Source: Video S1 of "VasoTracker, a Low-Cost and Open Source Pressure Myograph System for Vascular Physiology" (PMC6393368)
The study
The authors build a pressure myograph, in which an isolated artery is mounted between two cannulae and held at a set internal pressure, with software that measures its diameter live.

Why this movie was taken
It is a screen recording of the software during an experiment on a posterior cerebral artery from a male rat, at 60 mmHg and 37°C; no drug is mentioned. Top: control panel and current readings. Left: scrolling graphs of average outer diameter (blue, upper) and lumen diameter (red, lower) in µm; newest data are at the right (0 s). Right: notes table, above the unstained microscope image with the artery running vertically. Overlaid blue and red lines mark outer and inner diameter on 20 scan lines; black lines are rejected outliers. Measurements first use the full visible length; later the operator limits them to a boxed region of interest. Acquisition rate 2 Hz; elapsed time is printed on the image once tracking runs (366.76 s at the end). Playback speed is not stated.

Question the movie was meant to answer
How do the artery's outer and lumen diameters behave over time at constant pressure, and how well do the overlaid lines follow the wall?

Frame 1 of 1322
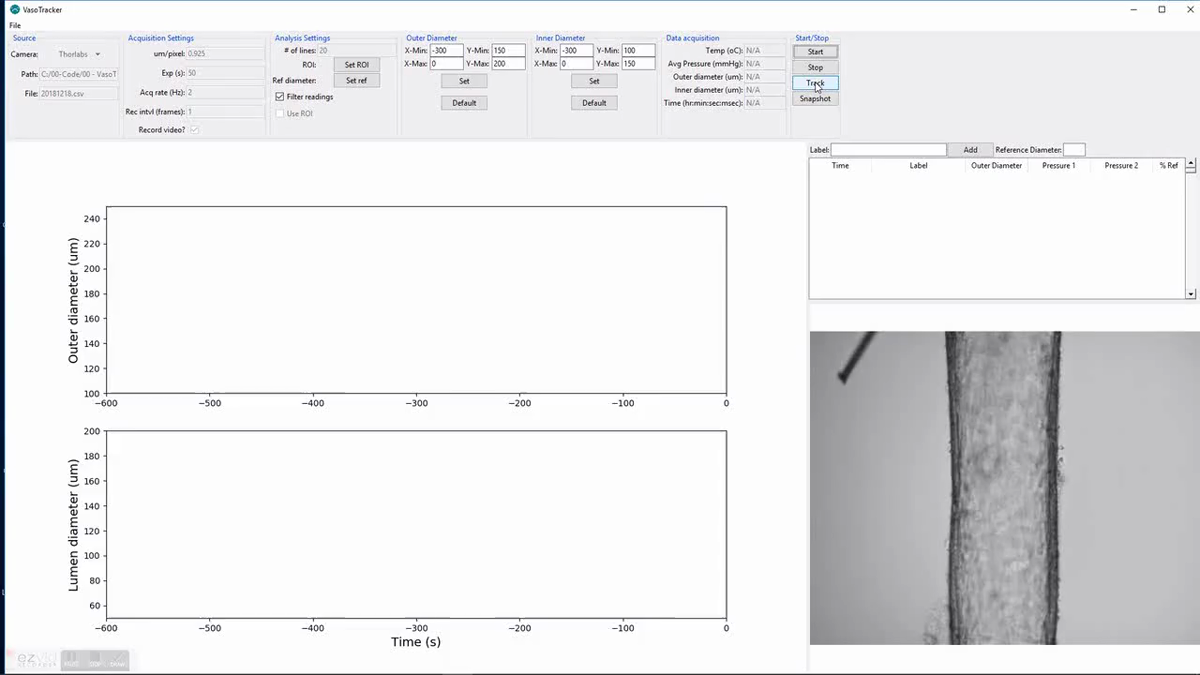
The posterior cerebral artery here is a living resistance-type vessel, tied between two cannulae so that 60 mmHg inside it stretches the wall as blood pressure would. Its wall has an endothelial lining, a few layers of smooth muscle wound mostly around the circumference, and a thin adventitia. In transmitted light each side of the wall appears as a dark, finely layered band where the light crosses it edge-on. The paler, mottled strip between the bands is the lumen, seen through the near and far walls.

In cerebral arteries generally, pressure depolarises the smooth muscle, calcium enters through voltage-gated channels, and myosin pulls the wall inward. This myogenic tone helps hold brain blood flow steady. Potassium channels and endothelial signals oppose it, and the balance can settle at a steady diameter or swing rhythmically (vasomotion). With pressure held constant and no drug mentioned, diameter changes would probably reflect the muscle's own activity.

The artery is now pressurised and open, with nearly parallel walls, a wide lumen and no local constriction; a little loose tissue clings outside. Tracking has not begun: the graphs are empty and the readings say N/A. One image without a relaxed reference diameter cannot show how much tone the muscle holds.

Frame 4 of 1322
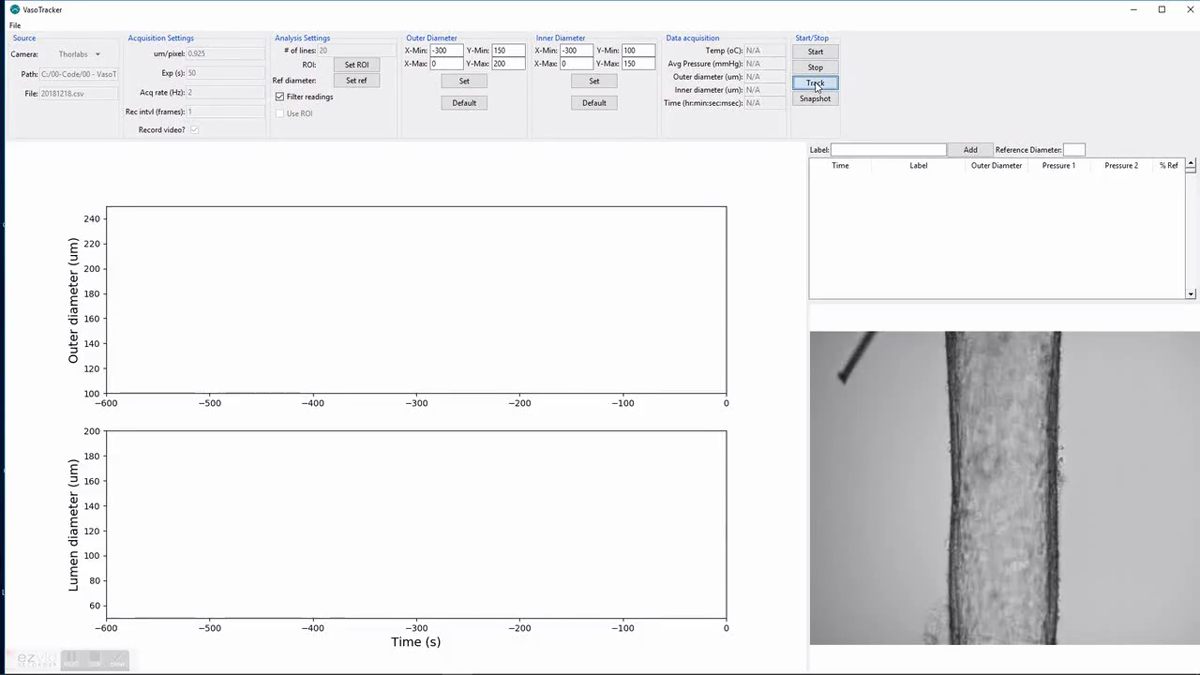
The artery cannot yet be judged still or moving, because the image on screen has not refreshed: the wall bands, the mottling over the lumen and the loose tissue outside are identical to the opening view. The smooth muscle could therefore be shortening, yielding or holding steady against the 60 mmHg inside without showing it here.

Even a live view this brief would probably show little. Smooth muscle in small arteries generally takes seconds to change diameter, because calcium must rise and myosin must be phosphorylated before the cells shorten. Nothing here separates steady myogenic tone from a passive, relaxed wall or from one moment in a rhythm. The operator is only now pressing Track, and no diameters have been recorded yet.

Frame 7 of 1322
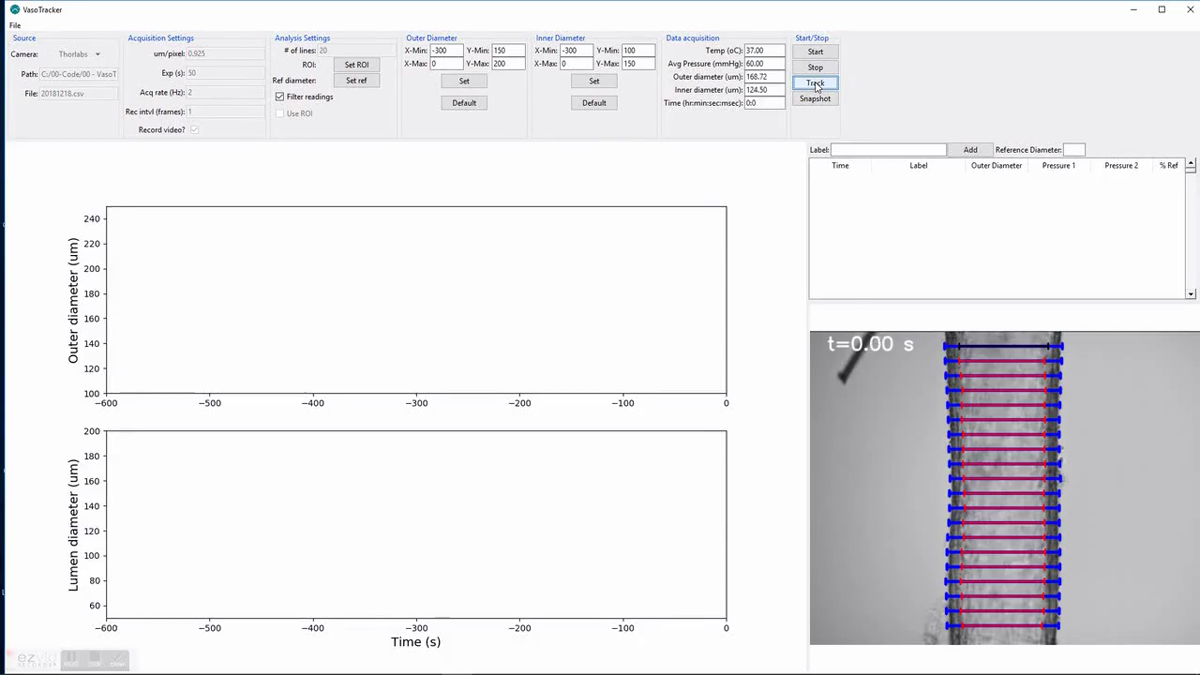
The artery gets its first measurement, taken on the same still view as before, so it does not show whether the muscle has moved. At 37 °C and 60 mmHg it averages 168.72 µm outside and 124.50 µm across the lumen, implying a wall about 22 µm thick. By Laplace's law, this wall carries roughly 22 kPa of circumferential stress, shared between the elastic matrix and any active smooth muscle. A wall this thick for its lumen is compatible with some myogenic tone, but without the relaxed diameter that remains a guess.

The vessel is slightly narrower midway than near the top, as it already was before tracking, so this is local variation in calibre rather than a new constriction. The overlaid ends follow both edges well, though the outer ones sit slightly beyond the wall in places, so thickness may be overestimated. Only the topmost lumen reading, wider than its neighbours, is rejected. At t = 0, there is no time course yet.

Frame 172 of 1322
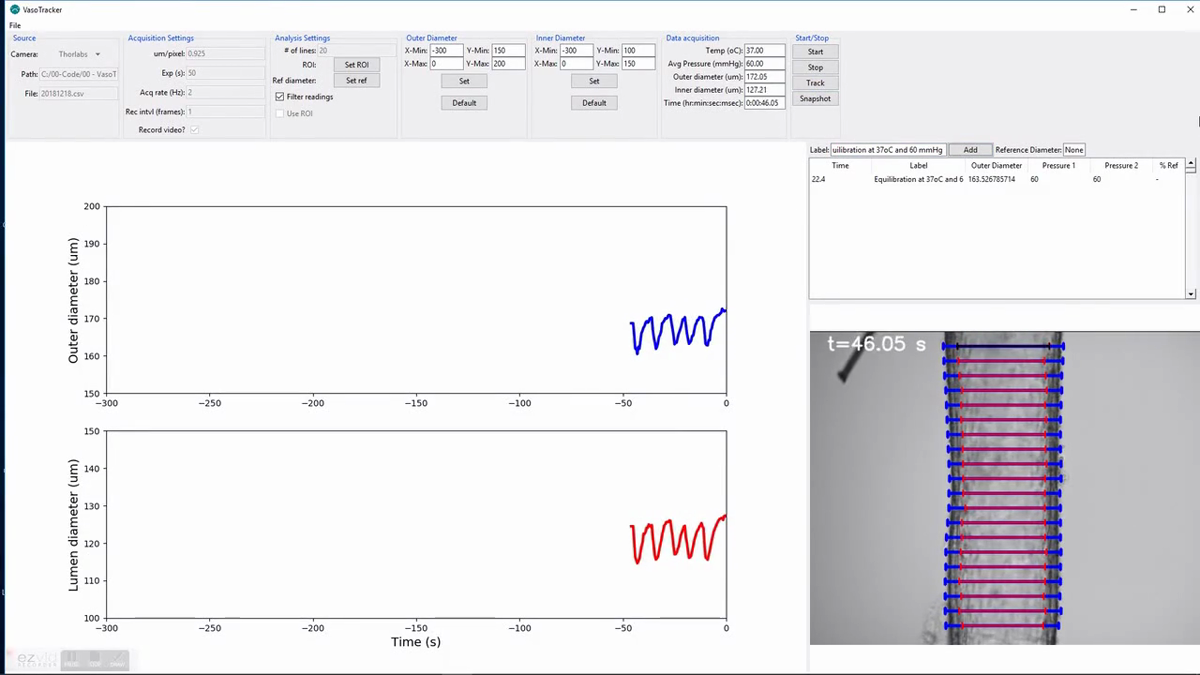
The artery is showing vasomotion: its smooth muscle rhythmically shortens and relaxes while pressure reads a steady 60 mmHg. In 46 s it completes five constrictions, 7 to 9 s apart, with the lumen swinging between about 115 and 126 µm and the outer diameter following in step. Each constriction takes about 2 to 3 s and each re-dilation is slower, which suits active contraction better than passive recoil. The wall is therefore active, settling the earlier doubt, and the 168.72 µm at t = 0 was one moment in a cycle, not a resting value.

Because the trace averages many positions, cells along the segment must act largely together, probably by sharing calcium and voltage oscillations through gap junctions. By Poiseuille's law, each narrowing would raise resistance about 40%.

The last dilation lasts longer and reaches 172.05/127.21 µm, so the next contraction is late. Both edges stay well tracked, apart from the rejected topmost lumen reading.

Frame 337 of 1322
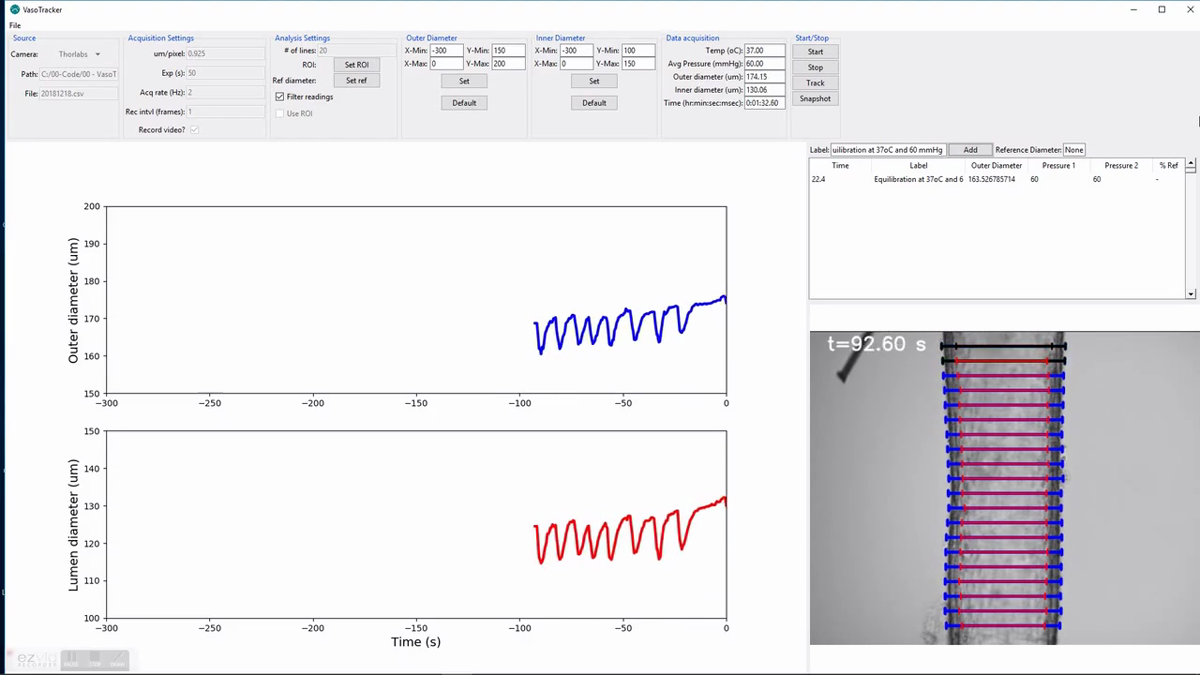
The artery's vasomotion is slowing and giving way to relaxation: the smooth muscle makes three more constrictions, near 48, 60 and 71 s, then leaves the wall open for about 20 s. These beats come 11 to 12 s apart, slower than before. Their troughs reach roughly 116 to 118 µm of lumen, the last being the shallowest, so the cells can still contract strongly together; mainly the pauses lengthen and the relaxed level rises, to about 132 µm. With pressure and temperature reading steady, the muscle is probably losing tone between beats as its calcium or membrane-potential oscillator fires less readily, perhaps because potassium channels or endothelial signals hold it more hyperpolarised. In another rat brain artery, blocking Kv2 potassium channels induced vasomotion (PMC10416909), so potassium current can suppress such rhythms. The movie does not show which acts here.

The wall's cross-sectional area is almost unchanged from 46 s, about 10,500 µm², as expected when a constant volume of tissue is stretched wider.

The final dip to 174.15/130.06 µm may be a new contraction starting, but the two wide uppermost outer readings are rejected here, which could account for part of it.

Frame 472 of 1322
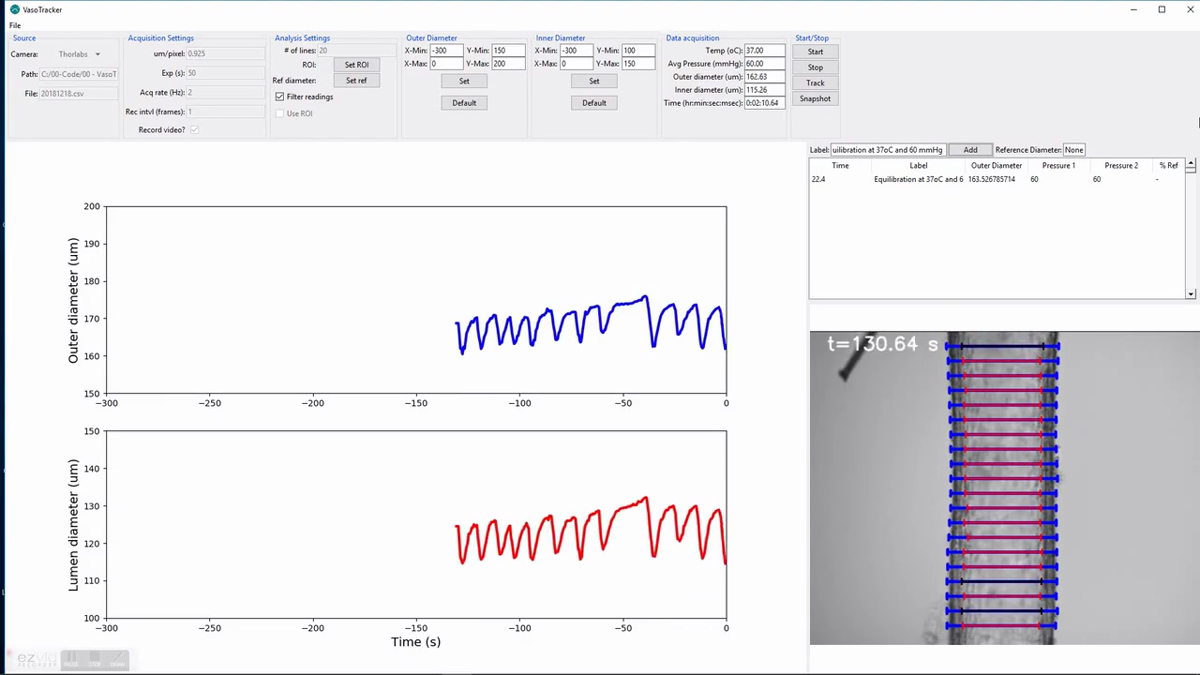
The artery has resumed regular vasomotion, so the 20 s opening was a pause rather than a lasting loss of tone. The dip at 92.6 s was the start of a real contraction, which took the lumen from 132 to about 116 µm within roughly 4 s. Three more followed, near 108, 119 and 130 s. The first of these was shallower, to about 120 µm, and the last stands at 115.26 µm now.

The muscle keeps the slower 11 to 13 s rhythm, and each cycle still shows quick shortening and slower relaxation. Because the vessel re-opens to 129 to 130 µm, wider than at first, while its troughs are unchanged, each full swing is larger and would raise resistance by about 60%. The oscillator is probably firing less often without weaker force, perhaps because the cells repolarise more fully or refill calcium stores longer between beats.

Both walls move inward along the whole visible length, supporting coupled cells. The lines follow them, with a few lumen readings rejected.

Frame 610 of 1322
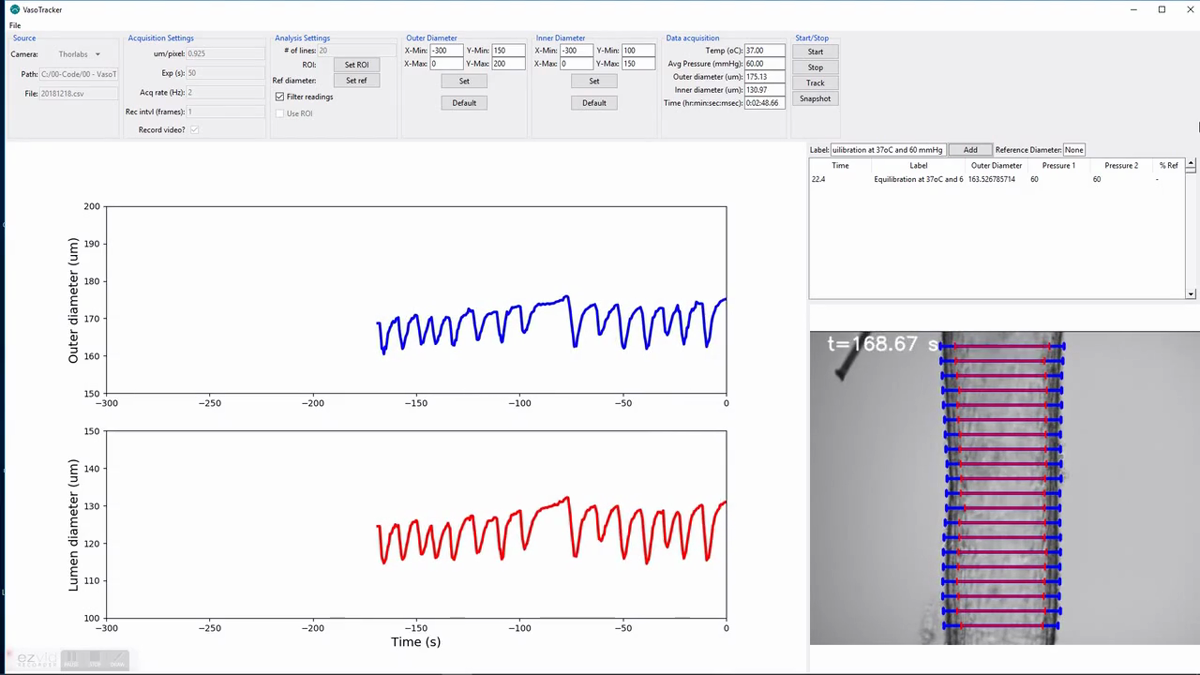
The artery's vasomotion sped up again and then opened into another wide relaxation, so its smooth muscle oscillator is changing pace rather than steadily slowing. After the trough at 130.6 s, the lumen narrowed near 140, 148 and 159 s, so beats came about 8 to 11 s apart. Only the first was shallow, at about 119 µm; the second and third returned to roughly 115 to 116 µm, so contractile strength is intact.

The second beat came after the shortest of these gaps, about 8 s, yet was nearly as deep as any. The shallow beat near 108 s had followed a longer gap. Incomplete recovery of calcium stores or ion channels between beats therefore cannot by itself set how deep a contraction goes; how many cells join in, or how fully they depolarise, may matter more.

About 9 s after the last trough, the muscle is still letting the wall open, to 175.13/130.97 µm. The two beats before that trough would have been followed by new shortening by now, so this may be another pause like the 20 s one. Pressure and temperature still read steady, favouring a change within the wall. Both walls have moved outward along the whole segment, consistent with coupled cells.

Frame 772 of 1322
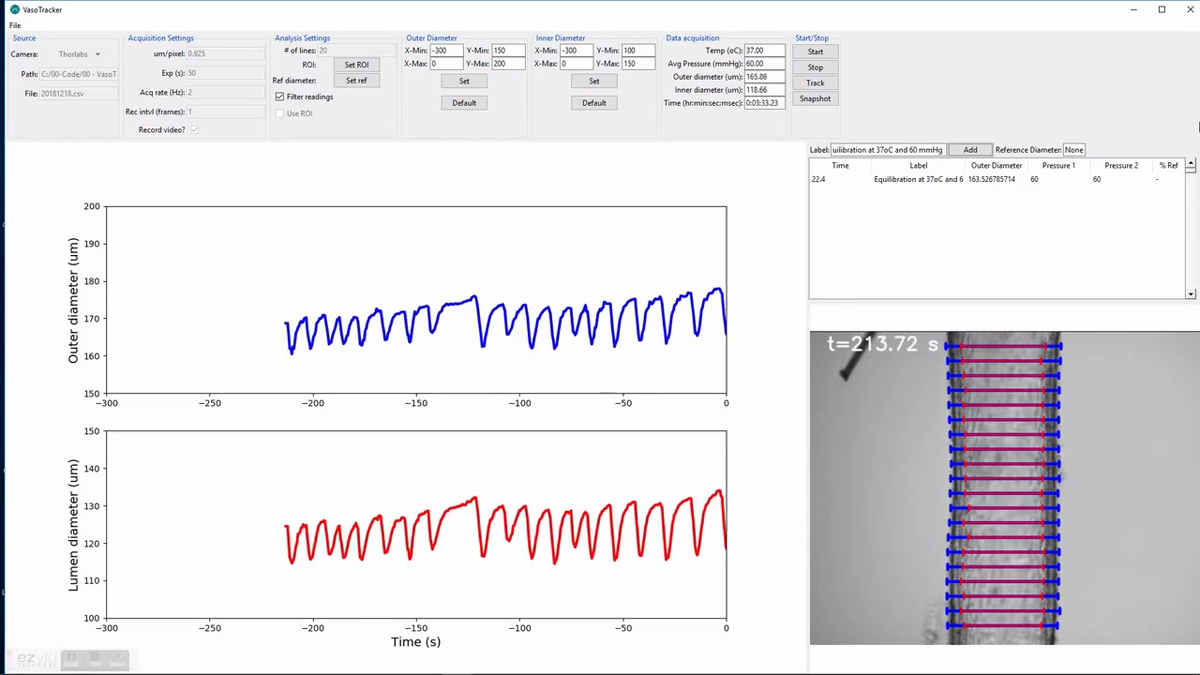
The artery is beating more slowly and opening wider between beats. No pause followed the last wide opening: the muscle contracted to a trough near 172 s, then again near 185 and 199 s, and has just shortened once more. Beats are thus 12 to 15 s apart, the slowest regular rhythm yet.

Relaxed lumen climbs from about 131 to 134 µm, exceeding even the 20 s pause, while the three completed troughs stay near 116 to 118 µm. Longer gaps give the slow relaxation more time, but rising crests probably also mean less baseline tone between bursts. The operator's note says "Equilibration", so the vessel may still be settling after mounting and warming. The largest swings would raise resistance about 60%.

At 165.86/118.66 µm, the contracting wall is about 23.6 µm thick, against 22.1 µm when relaxed at 168.7 s, while its cross-sectional area stays near 10,500 µm². The same tissue is being drawn inward along the whole segment, so the cells remain coordinated.

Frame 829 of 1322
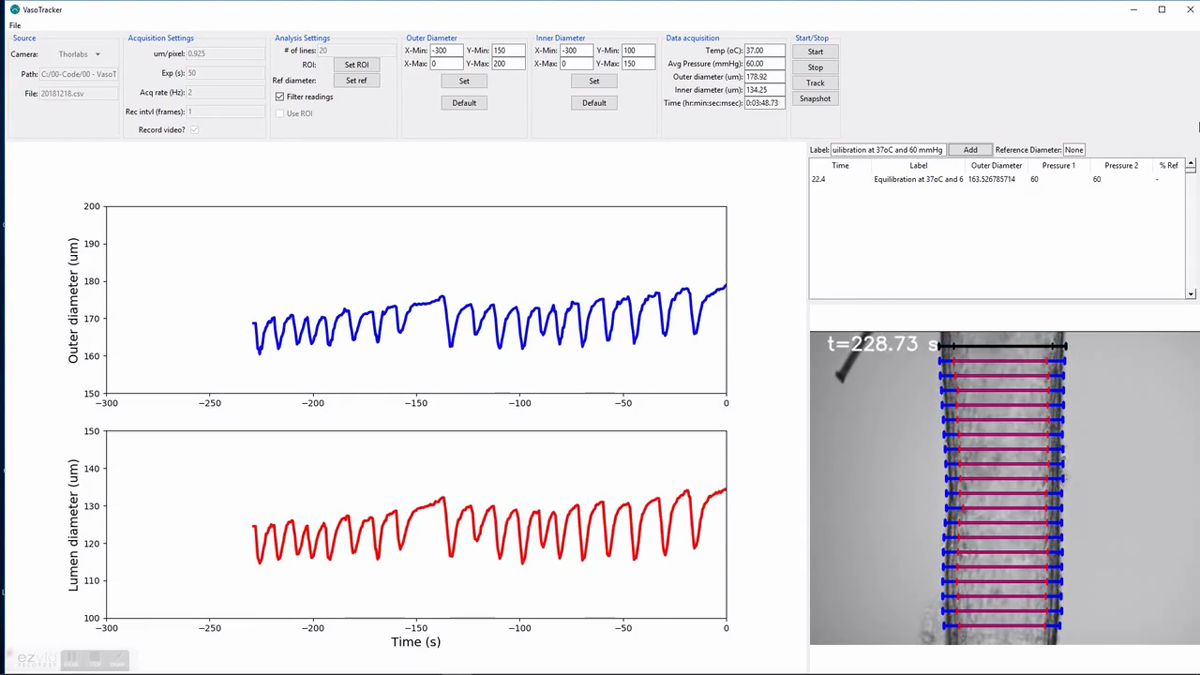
The artery has finished its contraction and relaxed to its widest calibre so far, with the muscle quiet for longer than in recent cycles. The wall was already at its trough at the last note. It turned outward within about 1 s from a lumen near 119 µm, the shallowest of the recent troughs, and opened to about 130 µm by 218 s. It then crept to 178.92/134.25 µm. The early opening probably follows calcium removal and myosin dephosphorylation, with pressure stretching the slackening muscle; the slow creep may be residual tone fading.

About 15 s after the trough, no new shortening has begun, whereas recent contractions started within 10 to 12 s. With pressure and temperature steady, this fits an oscillator still losing pace, though whether this is a pause remains open. The opening would cut resistance by nearly 40%.

Apparent wall area is about 4% higher, too fast for tissue growth, so edge placement probably explains it.

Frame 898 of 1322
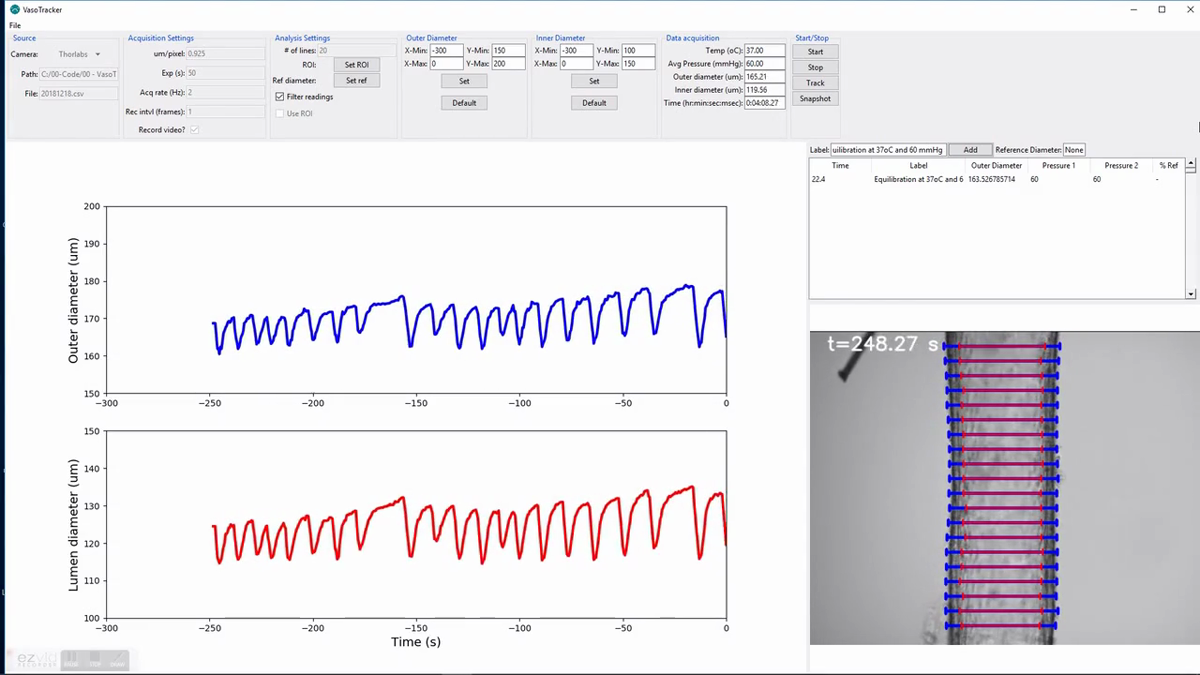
The artery did take a pause: its smooth muscle stayed quiet until about 232 s, letting the lumen reach about 135 µm, then contracted hard. Within roughly 4 s the lumen fell to about 116 µm near 236 s, some 22 to 23 s after the previous trough. This is the widest swing yet and would raise resistance about 80%. The oscillator therefore probably missed or delayed one cycle while the cells kept their ability to shorten together.

The wall then re-opened in two phases, quickly for 2 to 3 s and more slowly to about 133 µm by 245 s. Another contraction is now under way at 165.21/119.56 µm, about 14 s after the last one began, close to the earlier 12 to 15 s spacing. Delayed repolarisation recovery or slow calcium-store refilling could produce the long gap, but neither is measured.

Both walls move inward along the segment, but not equally. In the deep beat the wider end narrowed by about 13% and the opposite end by about 8%, so tone or wall stiffness probably varies along the vessel even though the rhythm is shared. Apparent wall area is back to about 10,200 µm², supporting edge placement as the cause of its earlier rise.

